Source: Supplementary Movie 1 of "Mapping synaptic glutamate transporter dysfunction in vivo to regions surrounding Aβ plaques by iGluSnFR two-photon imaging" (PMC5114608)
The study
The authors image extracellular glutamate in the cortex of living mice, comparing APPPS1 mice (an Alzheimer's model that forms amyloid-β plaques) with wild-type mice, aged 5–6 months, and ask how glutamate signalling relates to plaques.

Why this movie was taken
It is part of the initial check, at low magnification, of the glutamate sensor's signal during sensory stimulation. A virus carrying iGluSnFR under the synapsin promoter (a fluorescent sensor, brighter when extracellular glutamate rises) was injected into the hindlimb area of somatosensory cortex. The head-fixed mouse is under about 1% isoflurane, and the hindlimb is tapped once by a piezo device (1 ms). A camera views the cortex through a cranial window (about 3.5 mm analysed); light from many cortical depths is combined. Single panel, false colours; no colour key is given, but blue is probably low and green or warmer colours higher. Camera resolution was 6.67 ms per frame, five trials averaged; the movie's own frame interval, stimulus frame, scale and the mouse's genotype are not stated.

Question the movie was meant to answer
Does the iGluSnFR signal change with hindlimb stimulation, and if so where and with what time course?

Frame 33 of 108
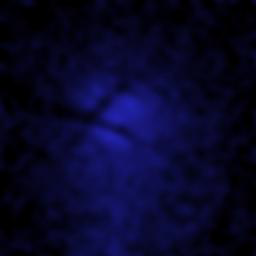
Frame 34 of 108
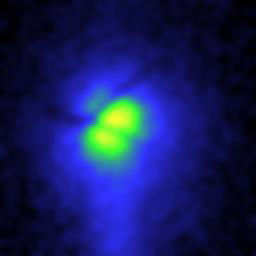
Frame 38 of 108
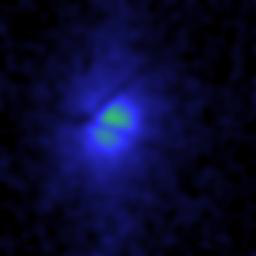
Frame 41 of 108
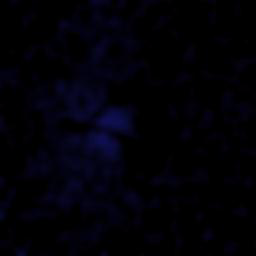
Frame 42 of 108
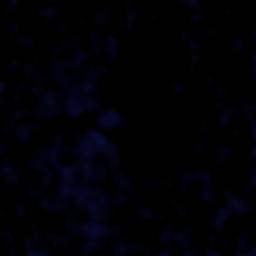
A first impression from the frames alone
Brief glutamate burst, near-silence, then a second prolonged elevation at the same site. Seen: the iGluSnFR signal jumps at frames 33-35, returns to the baseline range by about 41, and stays near or below visibility to 46. It then climbs through 52 and 62, peaks near 68 at a large fraction of the burst, and is still high at 108. Known: transporters clear a single pulse quickly, as the fast first decay suggests, so a pulse cannot linger this long. Inference: neurons probably release glutamate again, through recurrent or thalamic rebound firing or an active state triggered by the tap. Less discussed alternatives are a second sensory input (piezo bounce, limb twitch or rebound), activity-linked flavoprotein autofluorescence, which rises over hundreds of milliseconds in the same spectral range, or one large spontaneous event in one of five trials. The background does not predict a late phase larger than a tail, and genotype is unknown, so a link to plaques cannot be judged.

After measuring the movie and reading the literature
Two-stage glutamate response to one leg tap
After one tap on a mouse's hindlimb, the glutamate-sensor signal in the touch cortex flashes, disappears for under 0.1 s and then returns, weaker and longer, at the same place; the paper already plots this and calls it the secondary peak.

The key tests of cause are missing. No single trials, sham taps, limb film, glutamate-insensitive control or spike recording accompany this movie, and the wide-field Methods describe none. What follows is one movie of one animal, averaged over five trials.

A single tap to the hindlimb makes the glutamate sensor in touch cortex flash. The first reader noticed that the signal then vanishes and comes back at the same place, weaker but far longer. The pixels confirm it. On a relative scale the core rises from 0.11 at frame 33 to 0.86 at frame 35, where a third of its pixels are at the colour ceiling, and decays with a time constant near 18 ms. It reaches the display floor by frame 46, climbs to 0.50 at frame 68 and is still 0.32 at frame 108. All 50 frames from 59 onward exceed all 32 earliest frames, and the brightest point stays within 8 pixels of the first burst in 49 of those 50. Changing the assumed colour spacing shifts the late-to-early ratio between 0.44 and 0.66 but keeps both phases.

Three details limit it. The dark gap is partly a dip below baseline, hidden by a scale that stops at zero. A bump before the tap has nearly the same averaged map (0.973), so the map may reflect sensor expression. And the late area is only modestly broader here, not obviously 'much wider' as the text says.

The finding is already in the paper. Figure 1g plots this response; Figures 1h and 1i show a second elevation in plaque-bearing and wild-type means; Figure 1k measures 'peak 2'. The text names a secondary peak and says two-photon imaging usually did not show it, for unknown reasons. Other hindlimb figures show mainly one peak.

The cause is open. A lingering first pulse is excluded, and a plaque effect is unlikely because the wild-type mean shows it too. Renewed release in a late network phase is my best inference, about 65%: spikes in mouse hand cortex show a peak, suppression and a rebound near 289 ms. Against it, two-photon imaging even at 57 Hz usually lacks the second peak, and rebound after cortical stimulation is lost under isoflurane. A non-sensor signal stays possible, about 22%, because cadmium was tested only where the second peak is rarely seen. The observation is right, the interpretation plausible but untested, and novelty is low.

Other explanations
1. Slow uptake tail of the first pulse: about 2%. Against: floor at frame 46, then a rise.
2. Flavoprotein autofluorescence, blood-related change or another non-sensor signal as main source: about 22% (raised). For: seen in wide-field but not usually in two-photon, including 57 Hz; amplitude under 1%; no reflectance or sensor-free control in the wide-field Methods. Against: several sub-peaks (frames 53, 68, 83, 92, 99) are fast for metabolism and the rise starts about 80-90 ms after the burst, early for blood flow (established knowledge). Not excluded.
3. Second limb contact, twitch or piezo bounce: about 5%. Against: about 220 ms to the maximum, a long plateau, and a second phase in both group means. The limb was not filmed.
4. Spontaneous activity in one or few trials as the whole explanation: about 4%. For: the pre-tap bump resembles the response (0.973); only five trials averaged. Against: late phase in both group means.
5. Plaque effect: about 2%. The WT mean is at least as high as the APPPS1 mean in the late phase.

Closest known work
PMC5114608 (source, opened): same movie, its trace, group means and 'peak 2'. Nothing in the finding is left as new except the unquantified spatial detail in this one animal.
PMC12088680 (opened at passages): mouse hand S1 and M1 spikes after a 5 ms optogenetic hand stimulus: peak, suppression, rebound near 289 ms in S1. Same order, similar delay; differs in limb, readout and stimulus.
PMC10328504 (opened at passages): cortical electrical stimulation in awake mice gives brief excitation, about 125 ms off period, rebound with thalamic firing preceding cortex; absent under isoflurane. Similar sequence; differs in stimulus and state, and counts against the thalamic version here.
PMC6814845 (opened at passages): VSD imaging of hindlimb responses under 1% isoflurane; its 'secondary' response is in the other hemisphere, so not the same thing.
PMC7026117 (opened at passages): spontaneous cortical events that resemble sensory templates, relevant to the pre-tap bump.
PMC8084136, PMC12358812, PMC9270342 (opened at passages): no late excitatory phase of this kind in the passages returned.

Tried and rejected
Slow clearance tail: rejected by the return to floor. Repeated frames: 0 of 107 consecutive pairs identical. Colour-map spacing as cause: rejected, two phases remain under four spacings. Different site: rejected, 49 of 50 frames within 8 px. Shared map as proof of a tap-specific circuit: not accepted, because the averaged pre-tap bump has nearly the same map (0.973). Nine of ten literature searches used; no separate iGluSnFR paper on this late phase found.

